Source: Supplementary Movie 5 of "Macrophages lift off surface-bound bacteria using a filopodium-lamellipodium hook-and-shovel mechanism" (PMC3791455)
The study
The authors film live mouse macrophages (J774A.1 line) meeting E. coli already stuck to glass, to study the mechanics of how macrophages handle surface-bound bacteria. The glass is coated with fibronectin, to which macrophages adhere, and RNase B, a mannose-bearing glycoprotein to which the bacteria adhere through the FimH adhesin on their type 1 fimbriae.

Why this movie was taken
It is one of several close-up series used to track the position of a single bacterium while a macrophage encounters it. The bacteria carry the FimH-j96 adhesin; no inhibitor or antibody is mentioned for this movie. Imaging is label-free DIC (grey relief, no fluorescent marker), in a single panel. The rod-shaped body in the first frame is taken to be the tracked bacterium; nothing is labelled in the frames. The printed clock runs from 0:00 to 4:00 min:s over 81 frames, about 3 s apart. Scale bar 2 µm.

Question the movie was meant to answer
Does the bacterium change position during the encounter, and if so when, how fast, and what part of the macrophage is touching it at the time?

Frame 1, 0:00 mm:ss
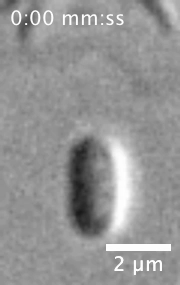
A macrophage is about to meet an E. coli cell that it must detach from a surface before it can swallow it. The bacterium holds on through FimH at the tips of its type 1 fimbriae, which binds mannose on RNase B. In other work this bond strengthens under pulling force, and the coiled fimbrial shafts uncoil to absorb load. The macrophage grips fibronectin, pushes out lamellipodia and filopodia by actin polymerisation, and normally wraps a particle in a phagocytic cup. Receptors, or FimH binding mannosylated proteins on the macrophage, could make the first contact. The experiment asks whether the macrophage can shift the anchored rod, and which structure does it.

For now the bacterium appears to be lying flat on the glass, about 3 µm long, with its outline smooth and no obvious macrophage structure over it. Dark and bright relief about 3 µm beyond one pole is probably the edge or protrusions of the approaching macrophage, though it could belong to another object. The faint texture in between might be a very thin lamellipodium, which DIC shows poorly, so I can't rule out early contact. This position is the reference for any later displacement; one frame cannot show how firmly the cell is anchored.

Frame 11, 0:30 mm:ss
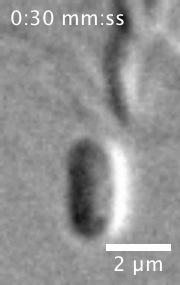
The macrophage is now reaching toward the bacterium with a protrusion, which supports the earlier reading of the distant relief as its edge. The protrusion barely advances at first. From about 0:09 its front moves roughly 2 µm in 20 s, near 0.1 µm/s, while shifting sideways, and the tip ends about half a micrometre from the near pole. That speed fits actin polymerising at the tip, as in filopodia of other cells. The narrow, curved shape suggests a filopodium, but it could be the fold of a ruffle. Because it fades around 0:15 and reappears along a different line, it may be a second protrusion, or one swinging in and out of focus.

The bacterium keeps its position and orientation within frame-to-frame variation, so the FimH anchors have not visibly yielded. Faint oblique texture between the two could be thin membrane already touching the pole, but contact is not established. If it exists, it has produced no measurable pull.

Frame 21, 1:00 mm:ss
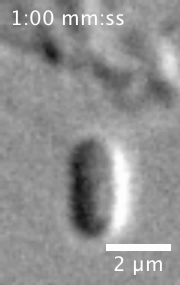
The macrophage has stopped advancing and is pulling its leading edge back. Its protrusion stays near the pole until about 0:39. By 0:45 a continuous cell margin becomes distinct, slanting past the bacterium, and the protrusion runs into it. The earlier filopodium reading is therefore weaker: the strand is probably a ridge or ruffle on a thin lamellipodium whose edge was barely visible in DIC. The margin is still sharp at 0:51, then breaks into irregular folds by 1:00, leaving a gap of about 1 to 2 µm. It withdraws several hundredths of a µm/s, slower than the earlier advance. This resembles the protrusion and retraction cycles of other cells, where actin retrograde flow and myosin pull back a poorly attached edge, but neither is visible here.

The bacterium stays put, shifting no more than about 0.1 µm, which is hard to separate from jitter. The faint texture near its pole has cleared, so any membrane contact there let go without measurably dragging the rod. This looks like probing, and does not yet test the FimH anchors.

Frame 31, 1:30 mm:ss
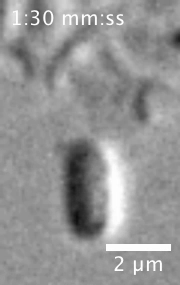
The macrophage now makes its first clear mechanical contact, and the bacterium yields slightly without coming off. Thin lamellipodium sweeps back over the 1 to 2 µm gap, roughly twice as fast as the first advance. As it arrives at the near pole, from 1:06, the rod first slides lengthwise away from the macrophage, about 0.15 µm by 1:12 and 0.2 µm by 1:15, before any tilt. By 1:09 the edge lies along one flank, about 1 µm past the near pole. By 1:15 it has thickened into a fold there and the rod has tilted by 5 to 6°, peaking near 7° at 1:18. The near pole swings away from the fold by 0.3 to 0.4 µm while the far pole hardly moves sideways, so the rod pivots about its far end.

The lengthwise slide and this direction suggest pushing, though pull from unseen membrane is possible. The fold then withdraws at 0.1 to 0.15 µm/s, clearing the pole by 1:30. Most of the slide and tilt relaxes with it, leaving the near pole about 0.15 µm aside. The near pole returns at about 0.02 µm/s, within the range of coiling speeds estimated for type 1 fimbriae under low flow (PMC3683016), so elastic tethering is plausible, though withdrawing membrane could have drawn it back. Faint membrane may still touch the near pole.

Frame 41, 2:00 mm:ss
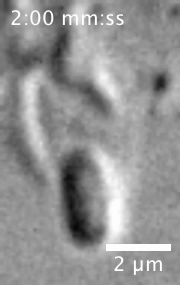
The macrophage has renewed its advance, this time on both sides of the bacterium's near pole, and the rod is slowly giving way. The old folds disperse by 1:36, then a straight ridge grows at nearly 0.2 µm/s between 1:39 and 1:45, stopping about 1 µm short of the pole. From 1:51 a curved margin spreads round the other side, meets that flank by 1:54, and by 2:00 has thickened into a fold beside it.

The rod moves about 0.25 µm away from the macrophage along its length, mostly in small steps after 1:36, and tilts several degrees as its near pole swings toward the new fold. It starts moving before either ridge touches it, so the force probably comes through thin, barely visible lamellipodium. Lengthwise movement suggests pushing, though stage drift could contribute; the tilt is real rotation. The FimH tethers are probably stretching or rebinding, since the rod remains flat and shows no abrupt release. Flanking membrane could precede a cup, but none is visible.

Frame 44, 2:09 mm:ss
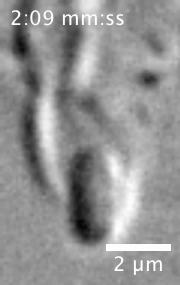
The macrophage now holds membrane close along one flank of the bacterium and appears to be adding membrane along the other, while the rod slides sideways. The fold that formed by 2:00 straightens, sharpens and sweeps inward at about 0.05 µm/s, its tip creeping toward mid-rod. The bacterium moves away from it, by nearly 0.3 µm at the near pole but only 0.1 to 0.15 µm at the far one, so this is mostly a pivot that undoes about 4° of the earlier tilt. At its middle the rod moves at roughly half the fold's speed. That favours pushing by the fold over pulling, with stage drift still possible for the shared part.

Along the opposite flank, the outline bulges at 2:03 and forks by 2:09, probably a second membrane edge separating from the rod's own relief. Two arms would fit an early phagocytic cup, though DIC cannot show whether they close over the top. Behind the near pole, ridges converge into a narrow neck, perhaps lamellipodium gathered by contraction. The slow, jump-free motion suggests FimH bonds are stretching or exchanging; detachment is not evident.

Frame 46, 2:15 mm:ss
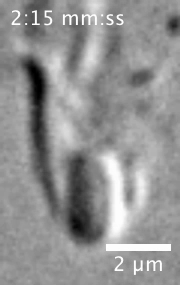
The macrophage now brackets the bacterium between two distinct membrane edges, the arrangement expected of an early phagocytic cup still open at the far pole. Along the first flank, the fold straightens and its tip extends roughly 0.7 µm toward the far pole, near 0.1 µm/s, while its mid-part closes in at about half that speed. Along the other flank, the forked outline resolves by 2:12 into the rod's own edge plus a separate membrane edge, which moves slightly outward; this supports a second arm.

The rod stops sliding away from the fold and, mainly after 2:12, shifts about 0.05 to 0.1 µm toward it, small but more than the frame-to-frame jitter. An advancing fold alone would not push it that way, so elastic recoil, membrane tension or the second arm may contribute. The FimH tethers therefore probably still hold.

The narrow neck behind the pole has dispersed into broad, patchy relief, so membrane there is probably spreading or refolding for now.

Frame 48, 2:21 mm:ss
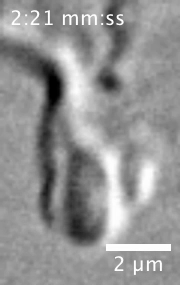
The macrophage is gathering its membrane behind the bacterium while the open arms of the possible cup loosen, and the far pole is still uncovered. Behind the near pole, the shoulder of the first fold moves inward about 0.5 µm in 6 s, near 0.1 µm/s, and a pale ridge sharpens beside it, running onto the rod's near pole. The narrow neck has thus re-formed; actomyosin tension or simple refolding could produce it.

The fold's tip gains little ground toward the far pole and instead swings away from the rod by about 0.25 µm, while the second arm moves outward by about 0.2 µm. A dark body in the macrophage, perhaps a vesicle or small ruffle, shifts roughly 1 µm toward the neck, mostly before 2:18.

The bacterium stays within about 0.1 µm, so this rearrangement has not visibly broken its FimH anchorage. Its near pole looks obliquely tapered, probably because membrane overlaps it, though slight rotation is possible.

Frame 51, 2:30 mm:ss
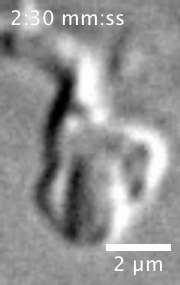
The macrophage has now carried its membrane round the bacterium's far pole, so the cup looks nearly complete in outline. The first fold's tip curls inward and crosses the remaining gap of about 0.5 µm by 2:24 to 2:27, near 0.1 µm/s, meeting the far pole. The second arm lengthens back about 1 µm and by 2:30 joins the neck as a continuous rim, bowing outward by roughly 0.3 µm.

Actin-driven extension probably moves the rim, leaving a loose pocket rather than a tightly zippered one. The neck sharpens, and a cross-ridge appears at its base from 2:27, perhaps from contraction or folding. The near pole and flank lose definition, probably under overlying membrane, but DIC cannot show closure above or below.

The rod's middle moves less than 0.1 µm, but after 2:24 the rod appears to pivot by roughly 4 to 8°, its far end toward the first arm where that arm curls in and its near end toward the second. Overlying membrane makes the near half uncertain. Wrapping has proceeded without visible detachment, and the FimH tethers probably still hold it to the glass while letting it turn.

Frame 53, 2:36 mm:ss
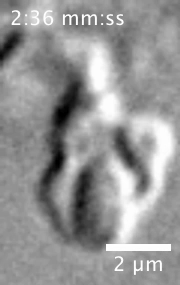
The macrophage is building up the second arm beside the bacterium, and the rod is shifting toward it. A dark inner border appears along this arm by 2:33 and sharpens by 2:36, pairing with the bright outer rim. The rod and the first fold show the same relief, so the arm is probably a raised lobe or ruffle filled by actin, and my earlier reading of a loose, empty pocket looks less likely.

The bacterium moves about 0.25 µm sideways; its near pole leads by 2:33, adding a few degrees of tilt, and the far end follows. The neck and outer rim move the same way, so shared drift may contribute, but the gap to the first fold widens by 0.1 to 0.15 µm. That suggests the rod is drawn along by attached membrane rather than pushed by that fold. The FimH tethers probably stretch or exchange, without abrupt release. The neck's ridge splits into two beads by 2:36, perhaps by local refolding.

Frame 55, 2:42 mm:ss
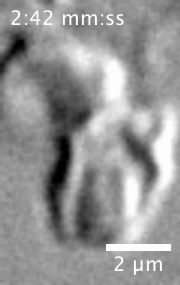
The macrophage is tightening one side of the cup and moving membrane forward over the bacterium's near pole. The first fold straightens, mostly after 2:39, and its bulge moves inward about 0.3 µm as the relief strengthens along its lower half and disperses at its shoulder. The neck's beads merge by 2:39; the ridge then bends into a cross-ridge at the near pole. Both fit membrane shifting from shoulder toward cup, with actomyosin contraction a possible driver.

The rod moves only about 0.1 to 0.15 µm away from the fold, less than the fold travels, so the gap narrows and the fold may now add a push. The neck shifts about 0.5 µm the same way, too unequal for stage drift alone. The near half of the rod loses contrast, probably from overlying membrane, although slight lifting is possible. No abrupt release is seen.

The cup looks less complete than I said: the second arm's arched link to the neck breaks up, leaving a free-looking rim end, and the first fold's tip no longer clearly meets the far pole.

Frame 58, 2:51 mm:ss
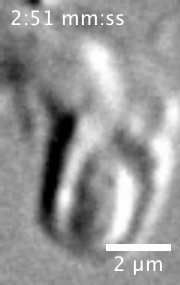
The macrophage is consolidating the first arm of the cup, and the bacterium is moving sideways toward it. By 2:48 the kinked fold has become a thick, straight band. It moves outward about 0.2 to 0.25 µm over the interval, and a faint rim now curves from its tip past the far pole, suggesting renewed wrapping there. At the near pole the cross-ridge merges into this arm's inner border, probably as membrane and actin are redistributed under tension.

The rod shifts about 0.1 to 0.25 µm nearly as a unit, turning by no more than about 4°. It follows the retreating fold by about the same distance, leaving a gap beside the second arm, which moves less than 0.1 µm along most of its length. That argues against drift or a push by the fold; pull through attached membrane or elastic recoil fits better. The FimH tethers probably stretch or exchange, since no abrupt release appears.

The rod's near half has regained contrast, so the covering membrane I inferred has probably drawn back, or the rod has levelled.

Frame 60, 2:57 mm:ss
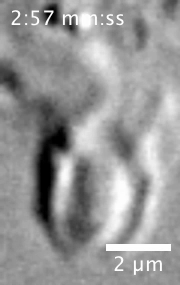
The macrophage is tightening the cup from both sides of the bacterium's near pole, and the rod keeps shifting toward the first arm. The second arm, nearly still until now, moves inward over both steps: its upper part closes by 0.3 to 0.4 µm, near 0.06 µm/s, and its inner border kinks. The first arm's shoulder drops toward the rod by 2:54 and then buckles, and the ridge that ran smoothly from the neck into this arm breaks at the near pole by 2:57. Actomyosin tension gathering membrane there could do this, as could passive folding. Its rim reaches the far pole more clearly, but closure above or below the rod remains unseen.

The rod moves about 0.1 to 0.2 µm along most of its length. Its near end may move a little more, but changing membrane relief there makes this uncertain, and no consistent rotation shows. The second arm's upper part travels farther than the rod, so a push is plausible, alongside pull from the first arm. With no abrupt release, the FimH tethers probably still hold, yielding gradually.

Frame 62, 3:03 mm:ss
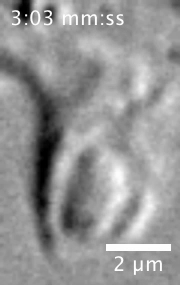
The macrophage is pulling its first arm taut while the cup opens again. By 3:00 the buckled shoulder smooths into one continuous, concave margin running from the cell body. By 3:03 its distal part has straightened and swung outward by about 0.3 µm, no longer curling round the far pole. A smooth concave edge fits cortical actomyosin tension, though actin-driven extension of the tip may contribute. The second arm loses its upper rim and clear link to the neck, leaving a short distal fold, while the neck's ridges disperse. The wrapping seen at 2:57 was therefore temporary.

The bacterium pivots by about 5 to 8°: its far end moves roughly 0.2 to 0.3 µm toward the retreating first arm while its near part stays almost still. Such unequal movement excludes simple drift. Pull through attached membrane is plausible, with some push from the second arm's inward-moving fold. The near outline also lies about 0.2 to 0.3 µm closer to the macrophage, perhaps an early backward pull or just uncovering. The FimH tethers probably still pivot or exchange; no abrupt release appears.

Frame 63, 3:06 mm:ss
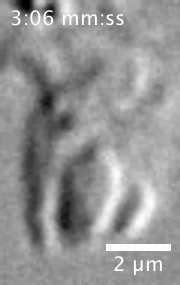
The macrophage is letting its first arm swing away from the bacterium, and the tension I inferred along that margin has apparently redistributed. The arm moves outward another 0.3 to 0.4 µm in 3 s, about 0.1 µm/s. The smooth, taut edge at its shoulder breaks into a branched fold with two dense knots near the neck, while the rest thins and weakens. Local actomyosin contraction or passive buckling of slack membrane could produce this. The second arm stays as a short distal ruffle, with its relief sharper, so the cup remains open at the far pole.

The bacterium largely fails to follow: its far end and opposite flank shift no more than about 0.1 µm. Only the near half of the flank facing the first arm bulges, by 0.3 to 0.4 µm. A rigid rod cannot widen this way, so overlying membrane or out-of-plane tilting is likelier than sliding. The FimH tethers probably still hold.

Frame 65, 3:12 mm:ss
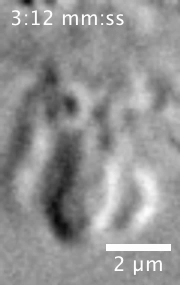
The macrophage is swinging its first arm away from the bacterium while drawing new membrane over the near half of the rod, so the cup is remodelling rather than closing. The arm's distal part moves outward another 0.6 to 0.7 µm, about 0.1 µm/s, and loses relief, probably flattening into thin lamellipodium or retracting. The second arm instead curves into an arc and lengthens roughly 0.4 µm back toward the neck, which fits local actin-driven extension or refolding.

Along the flank facing the first arm, dark relief spreads about 0.8 µm toward the neck and by 3:12 splits into two overlapping bands. That flank shifts outward by about 0.25 µm near the far end and up to 0.5 µm near the macrophage, while the opposite flank moves no more than about 0.15 µm, so the outline widens. This strengthens my reading of overlying membrane, although small rotation, roll or lifting of the rod is possible. The near-pole cap is no longer distinct, so exact displacement is uncertain. The bacterium has not visibly come free, and its FimH tethers probably still hold.

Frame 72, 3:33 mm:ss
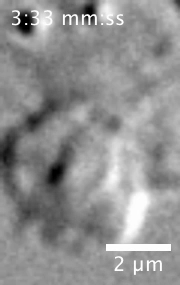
The macrophage has stopped opening the cup and spread a broad, rounded sheet past the bacterium's far pole. The second arm's tip reaches toward the far pole by 3:18, then thickens into a straight, fairly stationary ridge by 3:24. A faint margin bulges out beside the far pole, and by 3:27 the first arm curves into it, bounding a pocket about 4 µm across. Actin-driven lamellipodial spreading is the likely cause, with the ridges marking raised folds.

The bacterium's far half loses its sharp outline between 3:18 and 3:24. Its flanks fade and partly reappear, and by 3:33 clear relief remains mainly nearer the macrophage. Membrane may cover the far end or slide beneath and lift it out of focus; backward pulling is also possible. Without a visible pole I can't measure displacement, so continued FimH anchorage is now uncertain, and DIC doesn't show sealed engulfment.

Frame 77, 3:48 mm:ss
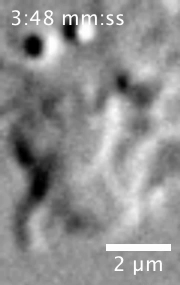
The macrophage is folding up the cup around the bacterium and may be drawing it back toward the cell body, though the relief can no longer identify the rod securely. By 3:36 a tapered, rod-like outline is briefly clear again, nearly 3 µm long and about 1 µm nearer the cell body than the rod lay at first; then its dark flank breaks into knots. Its bright flank shortens and ends about 1 µm nearer the cell body by 3:48, mostly before 3:39 and again after 3:45. If it still marks the rod, the FimH tethers have lengthened greatly or some have broken, but an overlying ridge could look the same.

Two round, high-relief bodies, probably vesicles or lipid droplets, move about 0.7 µm toward the cup. Cytoplasm is therefore flowing forward as the flank shifts backward, so whole-field drift cannot explain both. The first arm's folds converge inward by roughly 0.5 µm into a thick, branched fold after 3:42, consistent with actomyosin gathering. The second arm's stout ridge splits by 3:39 and thins. The far margin barely advances, so spreading has largely stopped; detachment and sealed engulfment both remain unproven.

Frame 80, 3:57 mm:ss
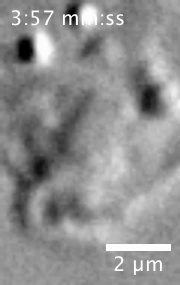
The macrophage is smoothing its folds into a rounded pocket, and the bacterium can no longer be followed with confidence. On the side facing away from the cell body, the rim of the folded arm curls inward by 3:51, and by 3:57 it runs most of the way round the far end. On the opposite side, crossed ridges flatten into a long, smooth margin by 3:54. This fits lamellipodial membrane spreading and unfolding under tension. The branched fold holds until 3:54, then breaks into a smaller knot.

The bright flank I used for the rod stops its steady retreat, shifting irregularly before fading by 3:57. That weakens my earlier reading of backward pulling: it may have been a membrane ridge. A parallel dark band, about 2 µm long, emerges from 3:54 and could be the rod's other flank or a new fold. A small dark body moves about 1.2 µm toward the cell body after 3:51, perhaps on retrograde flow. Release from the FimH tethers and sealed engulfment both remain unproven.

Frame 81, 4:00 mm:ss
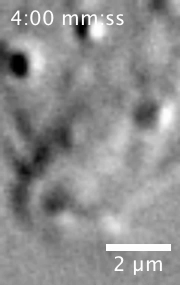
The macrophage is moving its cell contents forward into the pocket while the pocket's own folds draw back to meet them, and the movie ends without showing the bacterium's fate. Three high-relief bodies, probably vesicles or lipid droplets, each advance about 0.5 µm in 3 s, near 0.15 µm/s. The branched fold and the far rim shift the other way, 0.2 to 0.3 µm toward the cell body. Opposite movements cannot be stage drift; the pocket is shortening, perhaps as its edge retracts or contracts while cytoplasm flows in from behind.

The branched fold on the first arm's side re-forms as a Y, and the rim at the far end breaks into separate patches. The smoothing I described at 3:57 was therefore brief, and closure is not sustained. The 2 µm dark band loses its distinct outline as its end nearer the cell body fades, which favours a membrane fold over the rod's flank.

While it could be tracked, the bacterium pivoted and shifted by tenths of a micrometre beside flanking lamellipodial folds, consistent with yielding FimH tethers. Detachment and sealed uptake remain unproven.

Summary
A macrophage extends actin-rich lamellipodia over fibronectin towards a bacterium tethered by FimH to mannose on RNase B, so its forces must work against many small, probably stretchable bonds. It probed and retracted without measurable effect until about 1:03. From 1:06 thin lamellipodium reaching the near pole slid the rod lengthwise by about 0.2 µm. A fold beside it then tilted the rod by up to 7° (1:18), and most of both movements relaxed by 1:30. From 1:36 the macrophage returned, and by 2:09 to 2:15 membrane arms flanked the bacterium. These arms lengthened, loosened and partly wrapped the far pole (2:24 to 2:30, again near 2:57), but opened again by 3:03. The rod meanwhile shifted and pivoted without abrupt release, suggesting that its FimH tethers stretched or exchanged. After about 3:12 a broad sheet spread past the far pole, the rod's outline was lost among folds, and vesicle-like bodies moved forward. Actin extension and actomyosin tension are inferred, and the bacterium's final state is unknown.

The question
Partly. The bacterium moves, and only when lamellipodium is at or near it. It stays within about 0.1 µm until 1:03. From 1:06 to 1:15 it slides about 0.2 µm lengthwise, near 0.02 µm/s, then its near pole swings 0.3 to 0.4 µm aside as a fold lies against its flank. From 1:36 to 2:00 it slides about 0.25 µm lengthwise, near 0.01 µm/s, starting before any distinct ridge touches it. Between 2:03 and 3:03 it makes reversing sideways shifts and pivots, mostly 0.1 to 0.3 µm, about 0.02 to 0.05 µm/s, with arms beside both flanks. Comparing 0:00, 1:18, 2:00, 2:42 and 3:06 shows this. In companion movies of the study, a rod touched only by a thin filopodium-like strand stays within about 0.12 µm over 8 min, whereas an arriving lamellipodium pushes another rod lengthwise by about 0.4 µm in 6 s. That supports lamellipodial pushing here, though thin membrane is hard to see in DIC and the contacting part is often uncertain. After about 3:12 displacement, detachment and uptake cannot be judged.

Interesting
The bacterium largely springs back after the first push (1:18 to 1:30), its near pole returning at about 0.02 µm/s. Bacteria held by type 1 fimbriae also move back when flow drops, with coiling estimated at 0.01 to 0.04 µm/s (PMC3683016). Stretched fimbriae could therefore store and return this load, although withdrawing membrane could also have pulled it back. Confidence is high for the recoil and low for its cause. Optical-tweezer pushes on bacteria with normal or shaft-mutant fimbriae would test it.

The cup-like arms wrap and reopen repeatedly (2:24 to 3:12) instead of closing steadily. Resistance from an anchored target might stall closure, or these may be ordinary ruffles; in macrophages taking up antibody-coated beads, myosin II contributes to cup closure and some attempts fail (PMC8585483). I am fairly confident of the reopening, less that these arms form a true cup. Imaging LifeAct and a membrane marker in 3D, with anchored and loose bacteria, would separate these.

Vesicle-like bodies move towards the pocket late on (3:33 to 3:48, and by 4:00, near 0.15 µm/s), while at 4:00 the pocket's folds move 0.2 to 0.3 µm the other way. This could be retraction of the pocket with pressure-driven flow, or membrane delivery. The movement is clear, its purpose a guess. Lysosome and endosome markers, with myosin II or microtubule inhibitors, would test it.

